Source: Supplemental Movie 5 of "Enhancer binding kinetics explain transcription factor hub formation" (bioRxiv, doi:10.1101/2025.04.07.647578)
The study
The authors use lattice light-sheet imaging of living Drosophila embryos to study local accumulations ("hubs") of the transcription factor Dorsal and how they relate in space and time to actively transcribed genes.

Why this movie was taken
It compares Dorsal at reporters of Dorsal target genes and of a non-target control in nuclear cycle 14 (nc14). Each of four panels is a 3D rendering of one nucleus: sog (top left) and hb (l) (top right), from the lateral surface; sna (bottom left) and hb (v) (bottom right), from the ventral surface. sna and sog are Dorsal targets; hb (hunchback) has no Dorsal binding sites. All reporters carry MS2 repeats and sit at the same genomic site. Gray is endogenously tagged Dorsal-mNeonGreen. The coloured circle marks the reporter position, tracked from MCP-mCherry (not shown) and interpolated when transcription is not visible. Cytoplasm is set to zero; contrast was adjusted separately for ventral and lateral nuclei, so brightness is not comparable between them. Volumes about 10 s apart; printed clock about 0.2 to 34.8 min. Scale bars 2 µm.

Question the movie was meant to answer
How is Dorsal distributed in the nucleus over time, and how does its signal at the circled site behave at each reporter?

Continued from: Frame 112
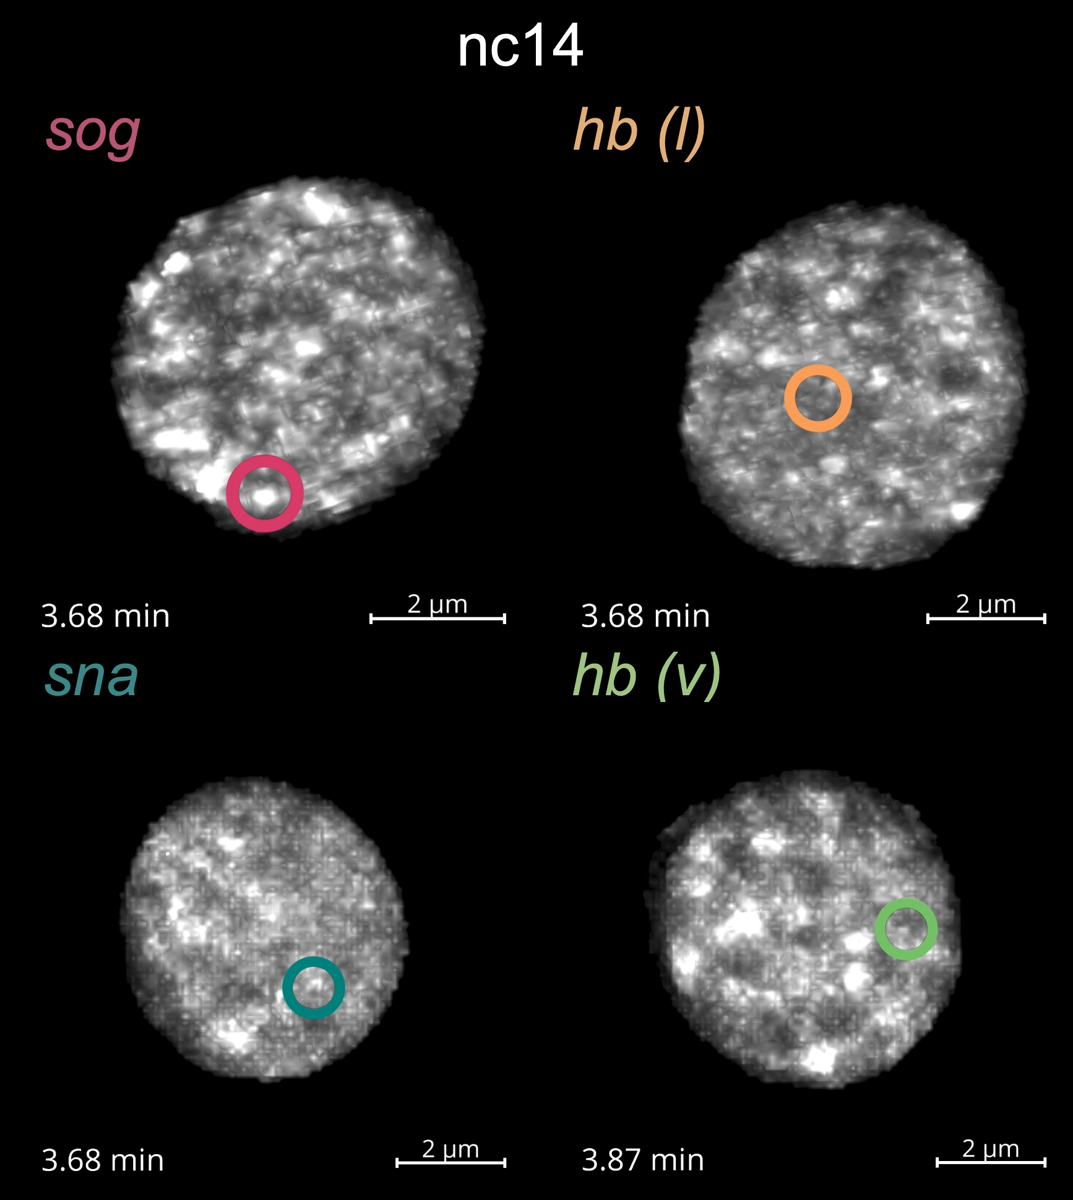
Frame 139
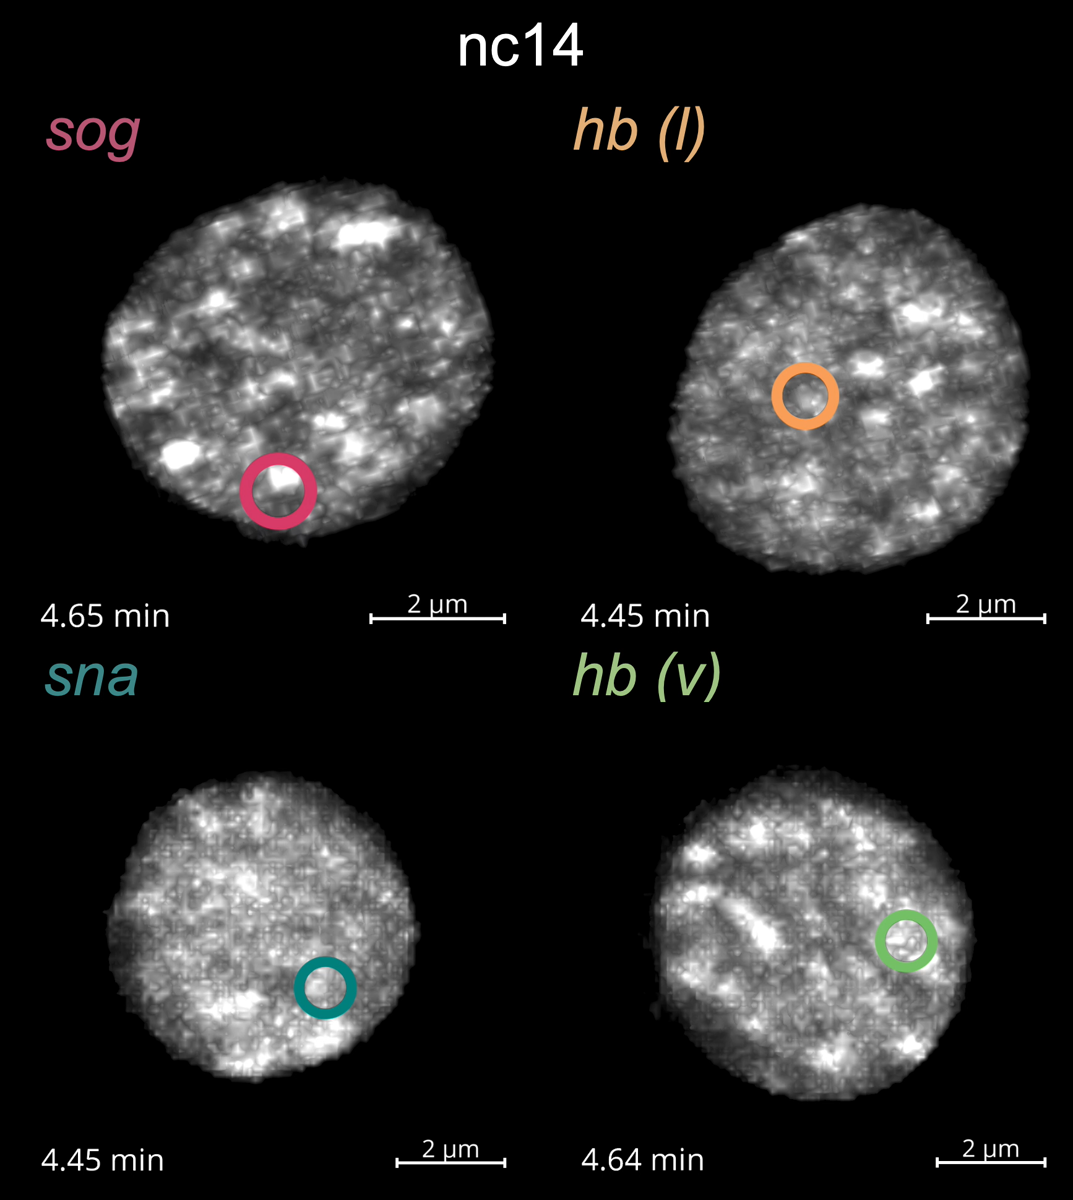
Dorsal holds on to the sog reporter longer than in its earlier visits, which strengthens the case for recruitment there. The compact focus seen at 3.68 min expands to fill much of the site at 3.87 min, stays bright but off-centre at 4.06 min, and reaches the site's edge by 4.26 min. Only moderate signal remains at 4.45 min, before a strong focus returns on the interior-facing side at 4.65 min. Dorsal molecules probably exchange within a cluster that lasts about half a minute. The off-centre position could reflect tracking error or a neighbouring patch overlapping the gene.

At sna, Dorsal forms its first bright focus, filling much of the site at 4.26 min and falling back by 4.45 min. In a companion MCP recording whose tracked spot follows this reporter's path, transcription becomes visible at 4.45 min, the next volume. The order fits Dorsal helping to start transcription, but one focus in one nucleus could precede it by chance, and the position was probably interpolated until the spot appeared.

Bright signal enters hb (v) at 4.06 min, lies mostly beside it at 4.26 min, and again fills much of it by 4.64 min. At hb (l), only weak specks appear.

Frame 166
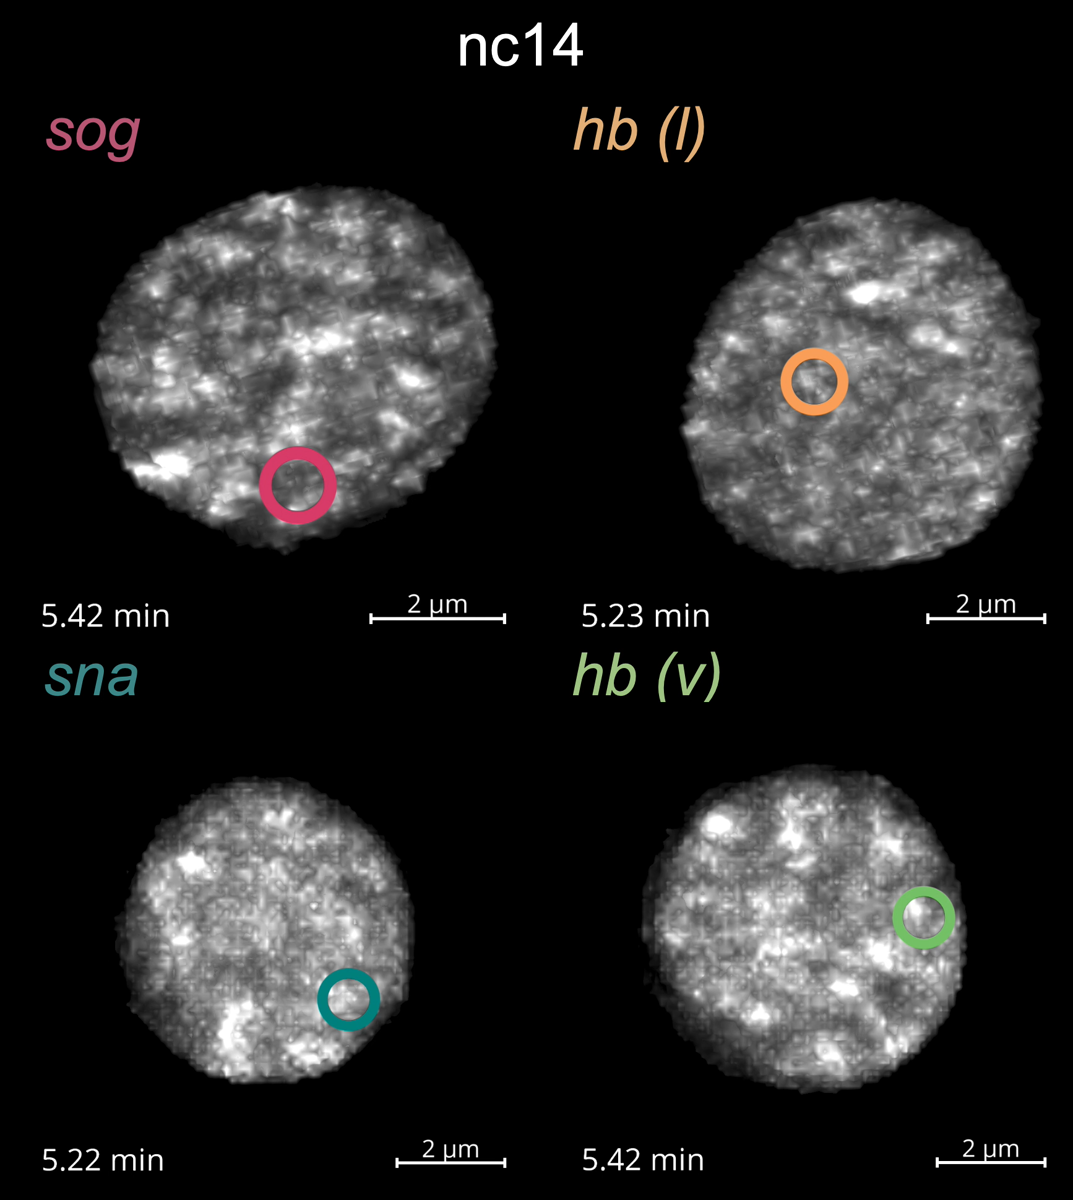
Dorsal returns to the sna reporter as transcription there gets under way, so recruitment is no longer hinted at only by sog. Signal within the sna site is moderate at 4.84 min, becomes a bright focus at 5.03 min, comparable to the one at 4.26 min, and declines by 5.22 min, with a small off-centre focus left at 5.42 min. Clusters may be assembling on the enhancer and dispersing within tens of seconds, though two visits could still be chance encounters.

At sog, Dorsal leaves after its longer stay. The focus shifts to the site's edge at 4.84 min, joins bright signal just outside at 5.03 min, and is absent at 5.23 and 5.42 min. This path suggests that the gene and a neighbouring patch moved apart, as well as possible unbinding.

Dorsal stays weak at hb (l), apart from signal touching its edge at 5.03 min. At hb (v), it fills much of the site at 5.03 min and forms a small off-centre focus at 5.42 min, so the ventral control still limits what the sna foci prove.

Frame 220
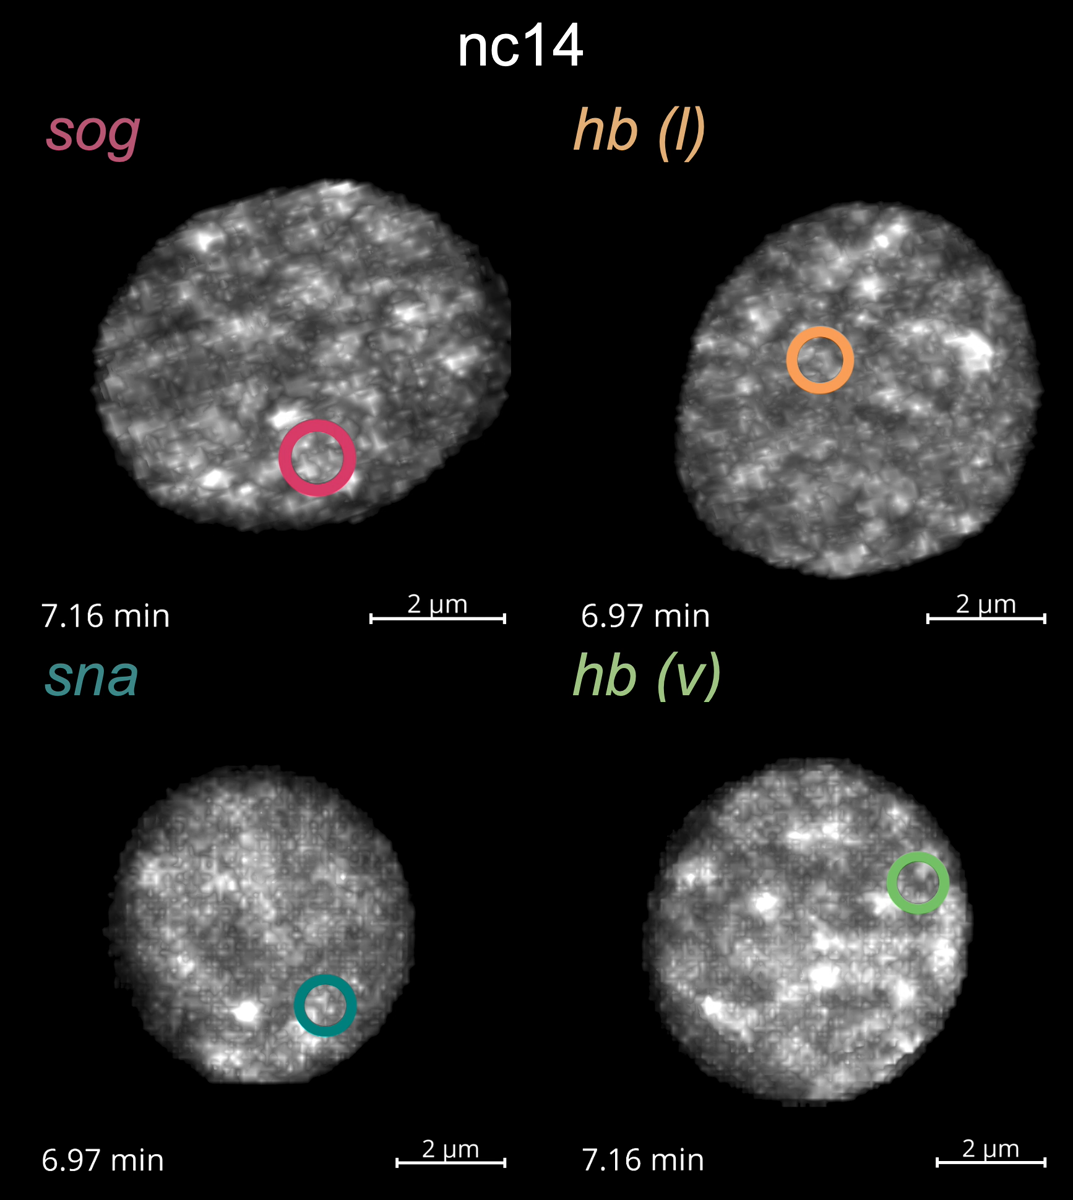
Dorsal stays off the sog reporter for about a minute, then returns and remains, so its visits are separated by gaps longer than the earlier on-off exchanges. The gene is dim from 5.23 to 6.19 min even though bright Dorsal gathers around it, including just outside on the margin side. A bright focus enters from that side at 6.39 min, Dorsal fills much of the site at 6.77 min, and after a dip at 6.97 min it is spread across the site again at 7.16 min. A nearby patch may have met the gene through chromatin motion, or Dorsal may have reassembled on the enhancer; this sequence fits either.

At hb (l), a compact focus appears at 6.39 min and is gone one volume later. Dorsal occupies hb (v) until about 6.2 min, then the site dims while a large accumulation lies beside it from 6.58 to 6.97 min. From about 5.8 min the hb (v) site moves in smooth, regular steps, so its position is probably interpolated and these contacts are weak evidence about the gene.

The sna site stays only modestly above nucleoplasm, with small foci at its edge at 6.39 and 6.77 min. The companion MCP recording shows its transcription rising strongly over the same period, so a bright Dorsal focus need not be visible while the gene is active.

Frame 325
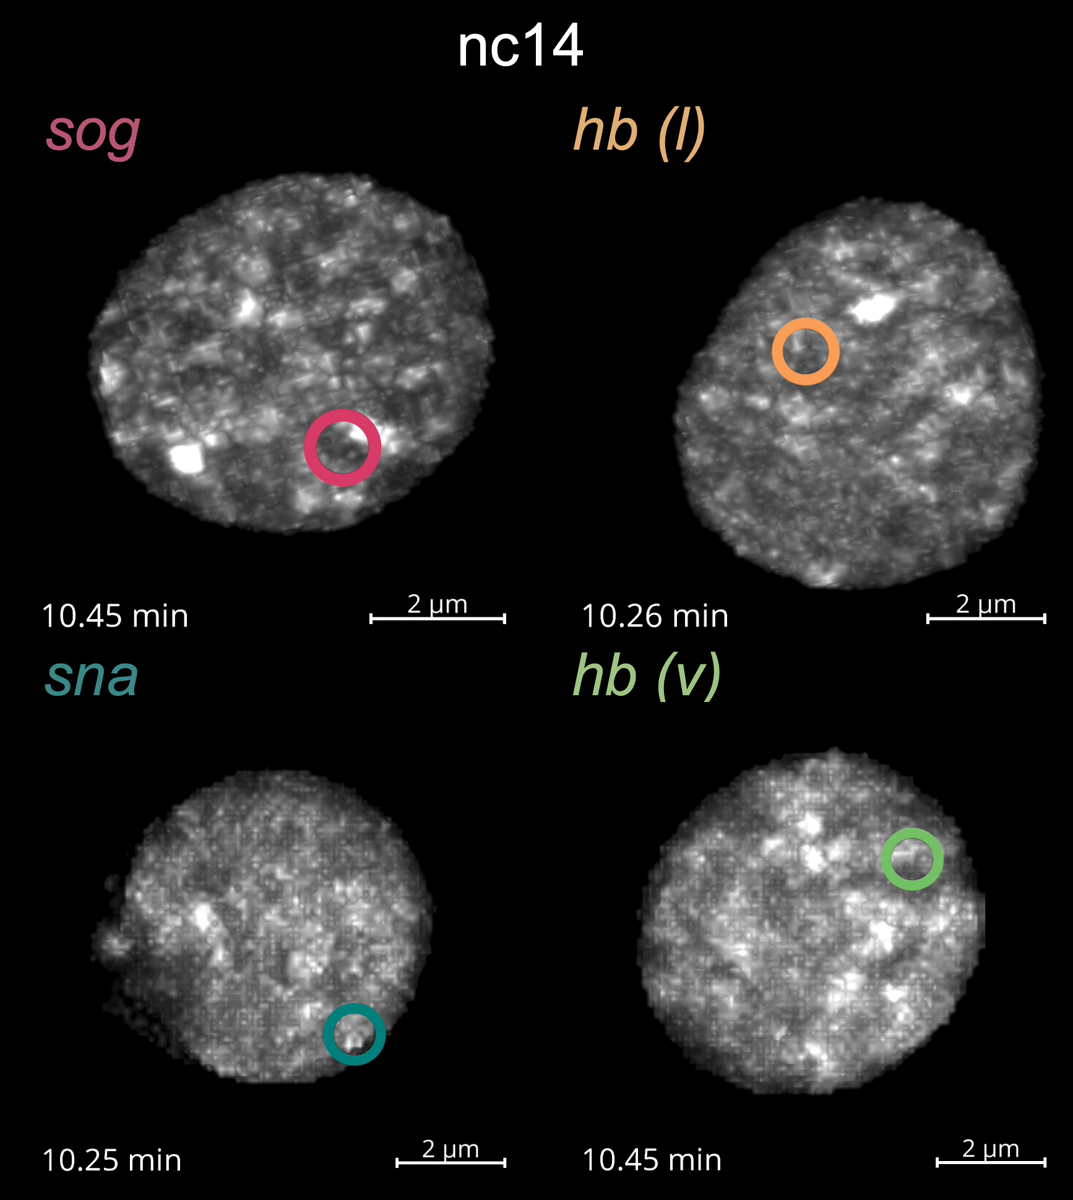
Dorsal keeps meeting the sog reporter, first for most of a minute and then in shorter contacts. It stays within the site from 7.16 to 7.74 min, strongest on one side at 7.55 min, and falls by 7.94 min. At 8.71–8.90 min a large accumulation lies beside the gene and a bright focus occupies one edge of the site; signal returns at 9.48 min, the site is dim at 9.68 and 9.87 min, and Dorsal reappears along the interior-facing edge at 10.45 min. Dorsal-rich chromatin may lie near the enhancer and contact it from time to time, although binding and release would look similar.

At sna, small foci appear and vanish within one or two volumes, at 8.32, 9.87 and 10.45 min, as the gene moves up to the nuclear margin; between them the site is near or below nucleoplasmic level. The companion MCP recording shows transcription at its strongest here, so visible Dorsal does not scale with output. The ragged opposite side of this nucleus is probably a masking error.

The hb (v) site is dimmer than most of its nucleus from 7.35 to 10.06 min, apart from a small focus at 8.1–8.5 min, but it lies near the margin and its position is probably interpolated. At hb (l), a large accumulation forms about 1 µm away while the locus stays mostly dim.

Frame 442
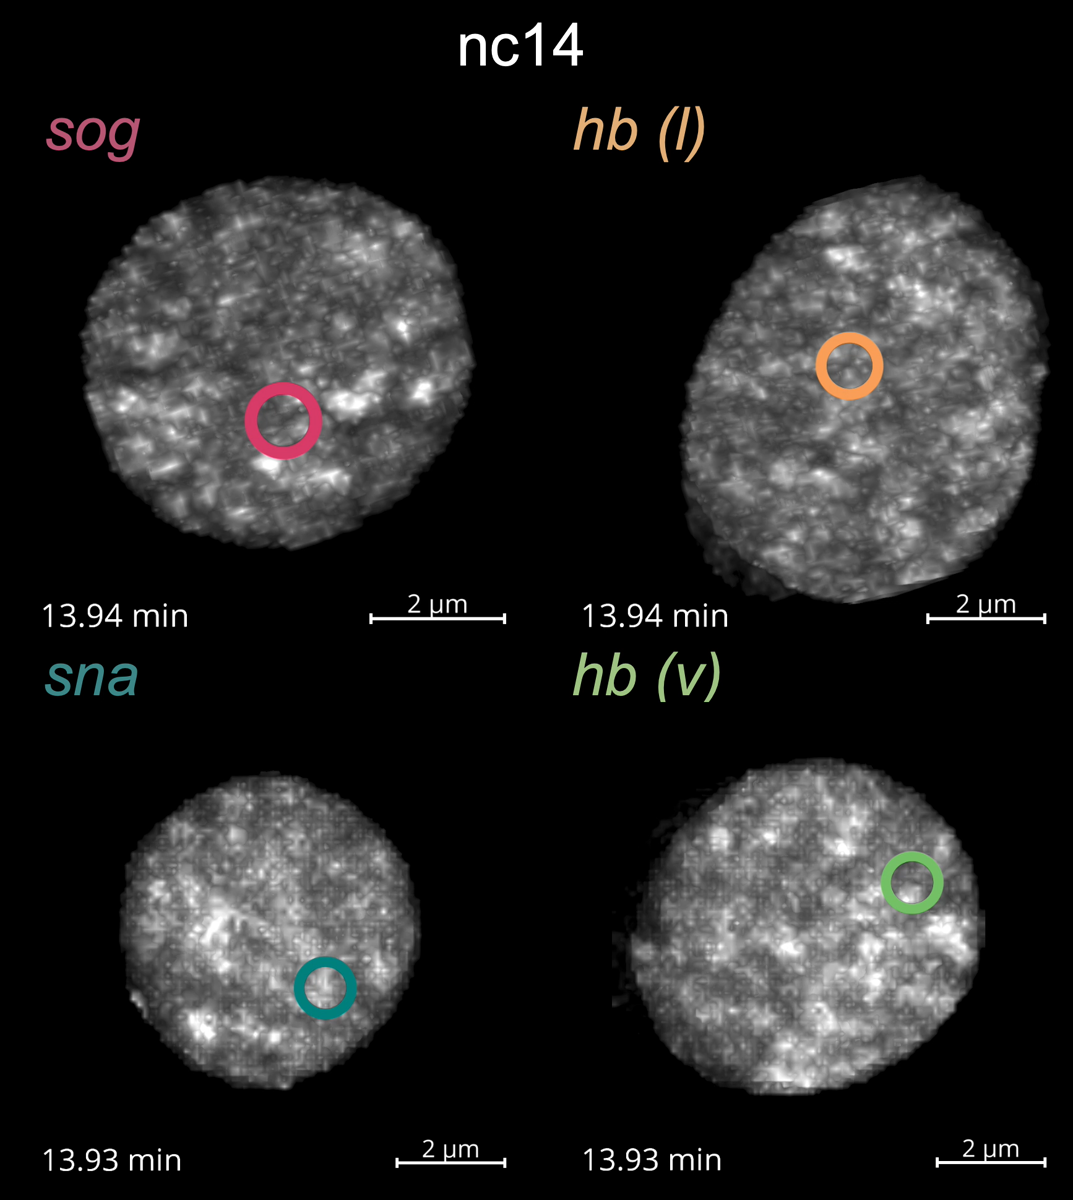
Dorsal occupies the sog reporter for over a minute, then visits it again in short episodes more than ten minutes into nc14. At 11.03 min an intense accumulation lies just outside the gene on the margin side; Dorsal then stays within the site through 12.00 min, filling much of it at 11.61 min. The site is dim at 12.58 min, brighter at 12.77 min, dim at 13.16 and 13.35 min, and bright again at 13.55–13.74 min before falling by 13.94 min. The outside-to-inside sequence fits a Dorsal-rich neighbour meeting the gene, or Dorsal reassembling on the enhancer.

The sog and sna reporters also end farther from the nuclear margin, probably through chromatin motion or nuclear rotation, which could change their neighbours.

The small sna foci do not last: the site is near nucleoplasmic level from 10.65 to about 12.2 min, then signal climbs unevenly from about 13.2 min and is clearly raised at 13.94 min.

Beside hb (v), one accumulation persists just outside the site from about 11.2 to 12.4 min, and Dorsal lies within the site at 11.22–11.42 and 13.16–13.35 min, though this path is probably interpolated. Dorsal also appears briefly within hb (l) around 12.4–12.6 and 13.35 min. The large accumulation near hb (l) is gone by 10.84 min.

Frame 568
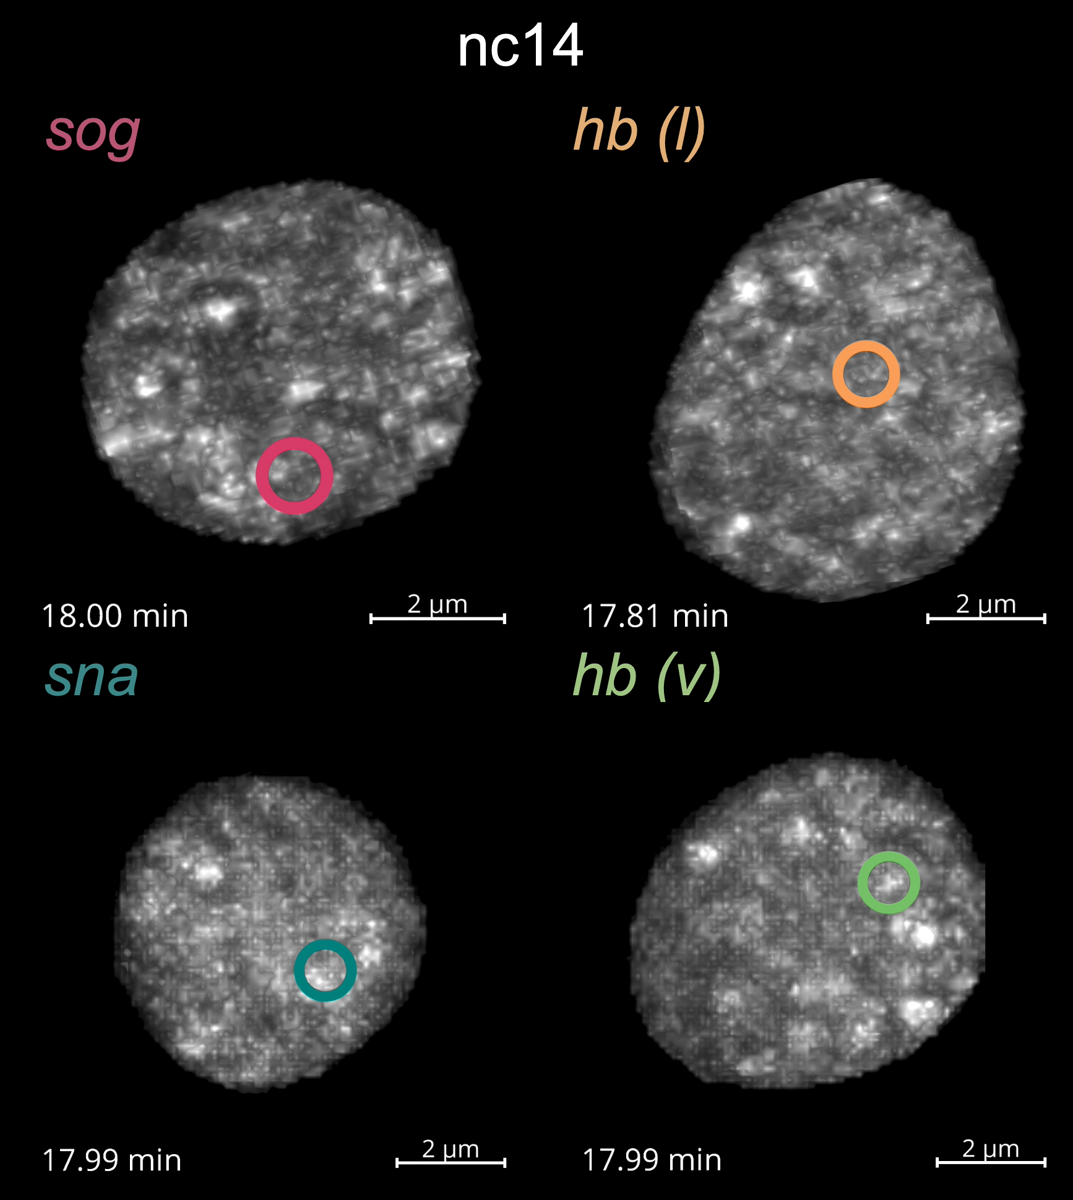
Dorsal settles on the sna reporter. From 13.94 min the site is brighter than most of its nucleus in nearly every successive volume, about 10 s apart, with bright foci at 15.10, 15.48, 16.26–16.45 and 17.03 min and diffuse raised signal between them, as the gene moves away from the nuclear margin. This is near-continuous association with fluctuating strength rather than separate visits. Dorsal molecules probably exchange while the enhancer, or a small domain around it, keeps collecting them.

The sog reporter has its strongest focus so far at 14.13–14.52 min, bright and central for about half a minute. Moderate Dorsal follows from 15.10 to 15.87 min, the site is dim at 16.45–16.65 and 17.23 min despite bright patches nearby, and brief signal returns at 16.84–17.03 and 17.61 min. Abundant neighbouring Dorsal therefore does not ensure contact with a target.

Dorsal also fills hb (v) at 15.29–15.48 min, forms a compact focus there at 16.26–16.45 min and returns at 17.2–18.0 min. Its position appears directly tracked here, so these meetings are meaningful: a gene without Dorsal sites in a Dorsal-rich nucleus can gather it repeatedly, though not as steadily as sna. The hb (l) site stays near nucleoplasmic level, with a brief focus at 18.00 min in that nucleus.

